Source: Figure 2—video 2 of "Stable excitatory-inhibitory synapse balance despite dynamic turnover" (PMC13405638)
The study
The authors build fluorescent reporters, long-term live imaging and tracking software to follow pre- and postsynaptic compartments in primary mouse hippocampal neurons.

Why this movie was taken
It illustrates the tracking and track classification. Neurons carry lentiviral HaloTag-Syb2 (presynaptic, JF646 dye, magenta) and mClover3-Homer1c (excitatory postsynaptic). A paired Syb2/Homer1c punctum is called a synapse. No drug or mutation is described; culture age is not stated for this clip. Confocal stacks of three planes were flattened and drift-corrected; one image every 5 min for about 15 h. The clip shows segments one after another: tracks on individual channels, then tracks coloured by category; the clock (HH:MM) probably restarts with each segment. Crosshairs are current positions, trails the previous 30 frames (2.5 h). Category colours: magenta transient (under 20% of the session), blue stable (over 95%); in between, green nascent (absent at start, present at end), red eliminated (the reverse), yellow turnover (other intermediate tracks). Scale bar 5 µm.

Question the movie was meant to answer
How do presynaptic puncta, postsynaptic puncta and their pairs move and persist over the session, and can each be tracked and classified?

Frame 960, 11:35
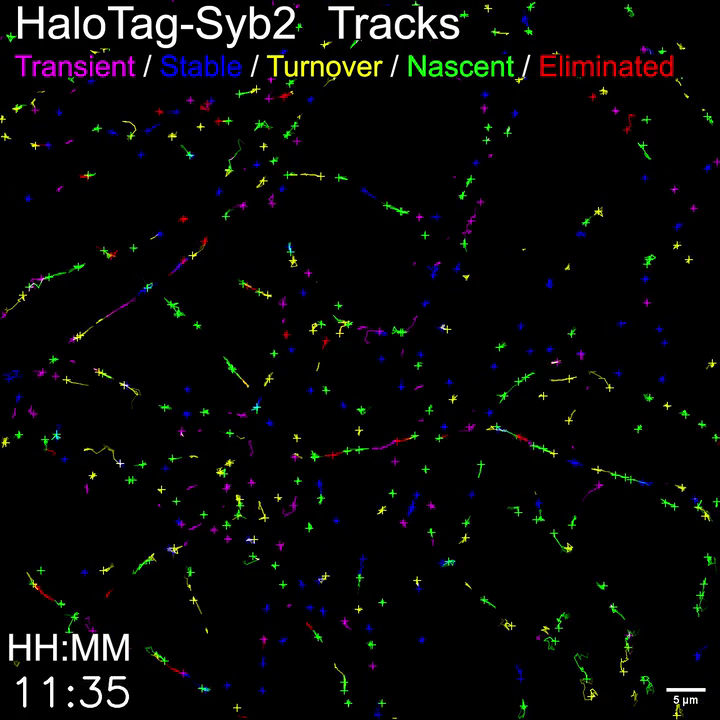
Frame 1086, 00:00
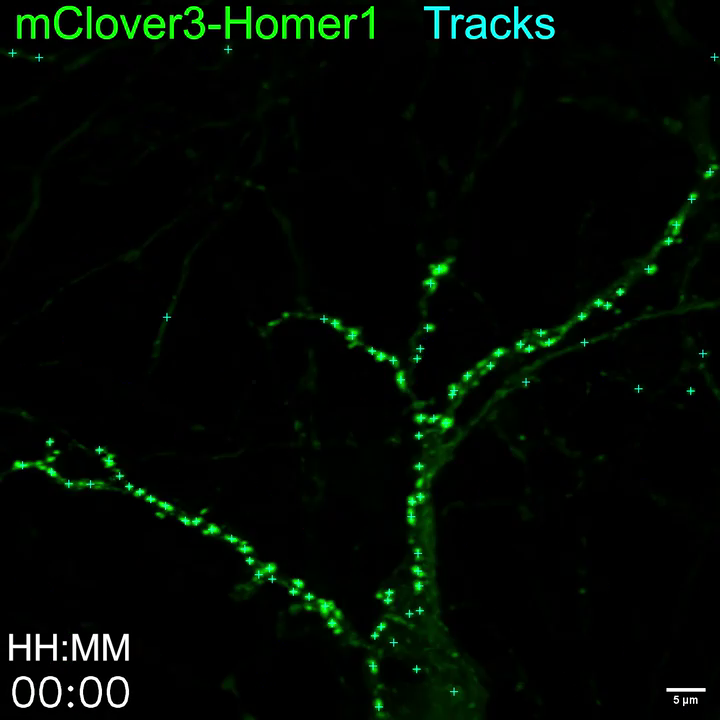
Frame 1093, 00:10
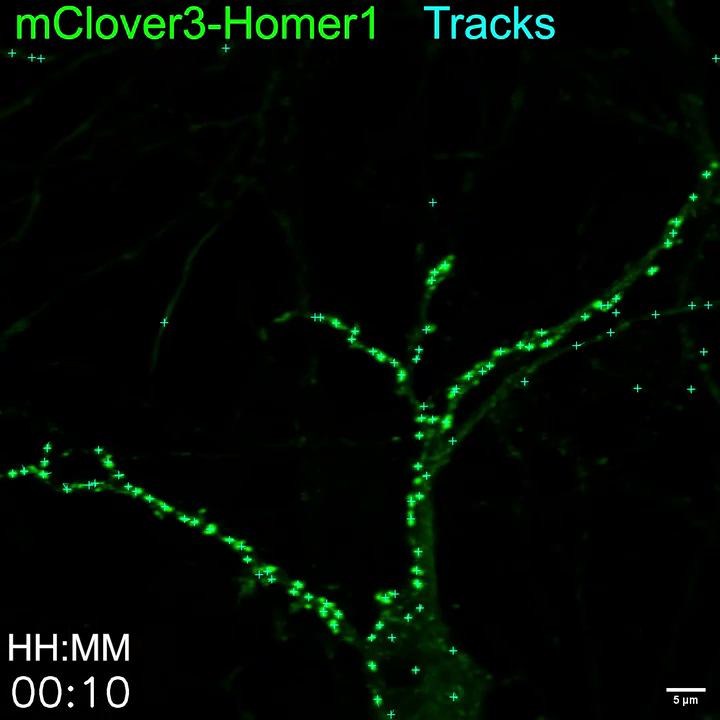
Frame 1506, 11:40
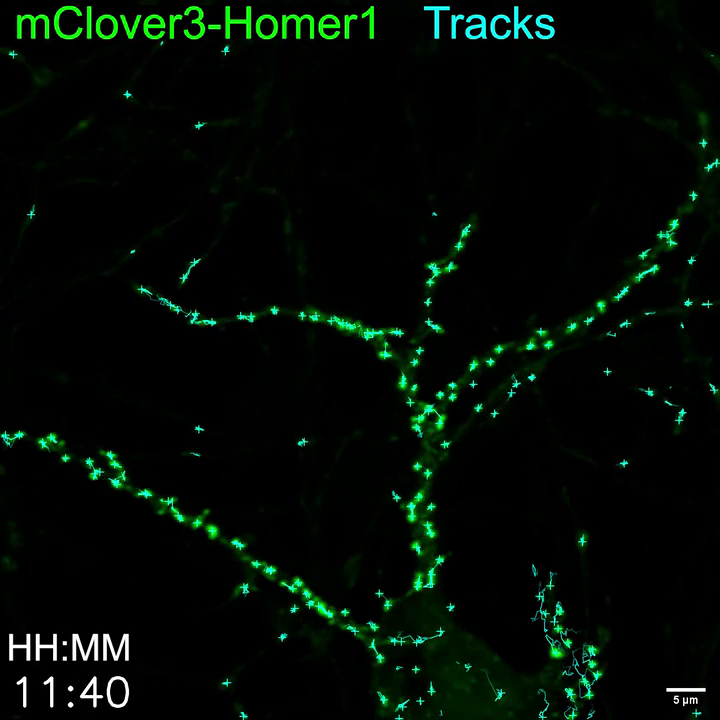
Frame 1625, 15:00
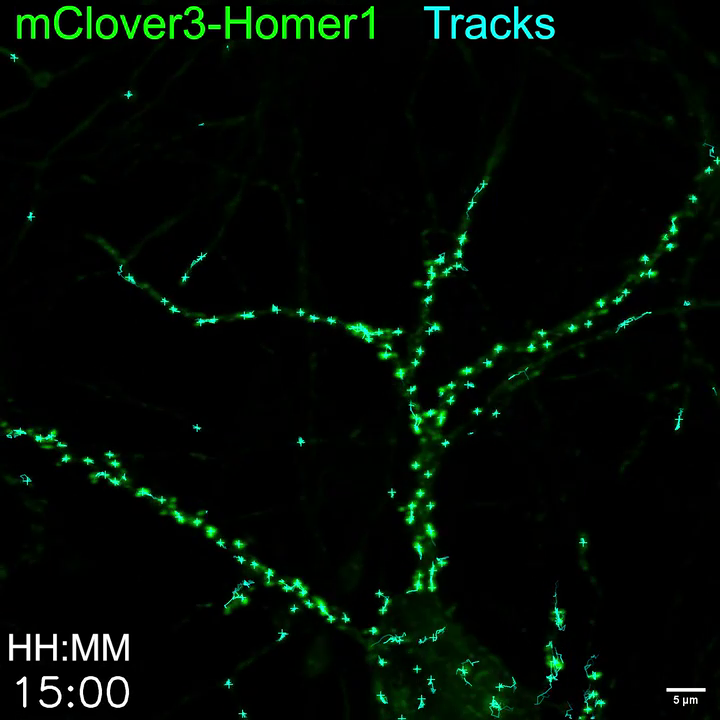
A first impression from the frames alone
A neighbouring dim neurite withdraws before the left fork branch grows into its space. Seen: at 00:00-01:40 a faint Homer1c-labelled neurite end reaches down ahead of the left fork branch. Around 03:30-03:45 its puncta leave long trails pointing back along the process. By about 06:00 its lowest marked point is roughly 7 µm higher. By 08:30 the left branch tip lies close to where that end had been, and the two then sit a few micrometres apart. The notes treat the branch's growth alone. Inference: this could be dendrite-dendrite repulsion or competition for territory, or two independent events. One case cannot show causation.

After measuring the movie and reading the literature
Dim neurite retreats before another branch arrives
In one movie, a faint neurite end drew back about 11 micrometres over five hours, starting while a growing dendrite branch about 14 micrometres away was not yet advancing, which gives no sign of repulsion by contact and most simply looks like independent neurite movement.

What would settle the cause, many approaching pairs compared with unapproached ends under a membrane fill, could not be done. Everything below rests on one event in one field.

The withdrawal itself is seen. A faint Homer1c-bearing neurite descends from the upper left, and at time zero its end lies ahead of the central fork's left branch. Its tip moves back along its own path by about 11 µm in five hours, then stays there for ten. Homer1c gathers into a bright bulb at the retreating end, while the shaft and the Syb2 axon it had crossed remain visible. Brightness was not steady: the axon signal roughly doubled over the first three hours and other controls varied. But the picture grew brighter as the tip vanished, which focus loss would not give. The first reader's 7 µm is an underestimate from a tracked spot.

The proposed repulsion is not supported. The dim end had lost 3 µm by 2.0-2.2 h at five of five thresholds. The branch made a lasting 2 µm advance only at 2.8-4.2 h, at six of six thresholds. Visible tips were then about 14 µm apart. Once the branch had passed, its shaft lay about 2 µm from the dim end, which did not move. Contact repulsion would need filopodia that this label does not show. A contact-free influence is untested, and withdrawal between 3 and 5 h does overlap with branch advance.

One other dim process, at the top right, withdrew or faded with no bright tip advancing nearby. It is weak support, because its tip could not be tracked and focus is not excluded. Against an 'ordinary' reading, most ends in two crops of Figure 1-video 1 were steady and only one shortened slightly, so I put independent retraction at 75%, not higher. No other movie was a fair test of the pairing.

The branch later followed a Syb2 axon present from the start. Whether the vacated space helped it is not known.

The source paper pictures the event without mentioning it in the passages searched. Figure 2D follows this branch and shows the faint process crossing the axon at 0 and 2.5 h and gone by 5 h. Figures 1 and 3 and both supplements to Figure 2 add nothing on it. The nearest opened paper, PMC8363002, already records retraction of unperturbed cultured dendrites. What remains is a single, well-timed example: a sound observation, of modest interest.

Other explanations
1. Contact repulsion by the left branch: about 4%. Visible tips about 14 µm apart at onset; no retreat at about 2 µm. Needs unseen long filopodia; no membrane fill in this movie.
2. Contact-free signal or competition: about 10%. Order alone cannot exclude it; lack of response at close range speaks against it. Untested.
3. Withdrawal permitted the branch's growth: about 8%. Order fits (2.0 h before 2.8-4.2 h), but the branch started about 13 µm away. It later followed a Syb2 axon present from 0 h.
4. Focus, drift, bleaching or sideways movement: about 3%. Brightness was not constant, but the crossing axon and shaft persist and the bulb moves continuously along the path.

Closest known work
Nearest: PMC8363002 (opened). Terminal dendrites of cultured rat cortical neurons over 4 h: wild-type ones extend, retract and prune (4.6% of 131 pruned). Same: unprompted retraction. Different: cortical cells, cytoplasmic fill, no neighbour analysis in the passages read.
PMC3788765 (opened): cultured rat hippocampal neurons at DIV 3-7; some primary dendrites and branches protrude and retract, and filopodia touch, detach and retract. Different: mainly filopodia and contact.
PMC2959082 (opened): review; neurites touch then retract in fly sensory and mouse horizontal cells; contact-independent axonal tiling exists. Different: no visible contact here.
PMC5233417 and PMC4338060 seen as listings only. Left as new: only this one example with a Homer1c label and its order relative to a nearby branch.

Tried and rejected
Branch tips from a fixed-path kymograph, connected components and a first column walk were wrong and discarded, as was a check's rank correlation (rho near 0). In a check the dim trace after 8.2 h locks onto the branch crossing the path and is ignored. The tracker used was checked by overlay and rerun at several thresholds. The dim tracker still jumps in single frames (for example 0.5 h and 10.8 h). The top-right tip could not be tracked. Brightness controls of a check were spoiled by overlays.

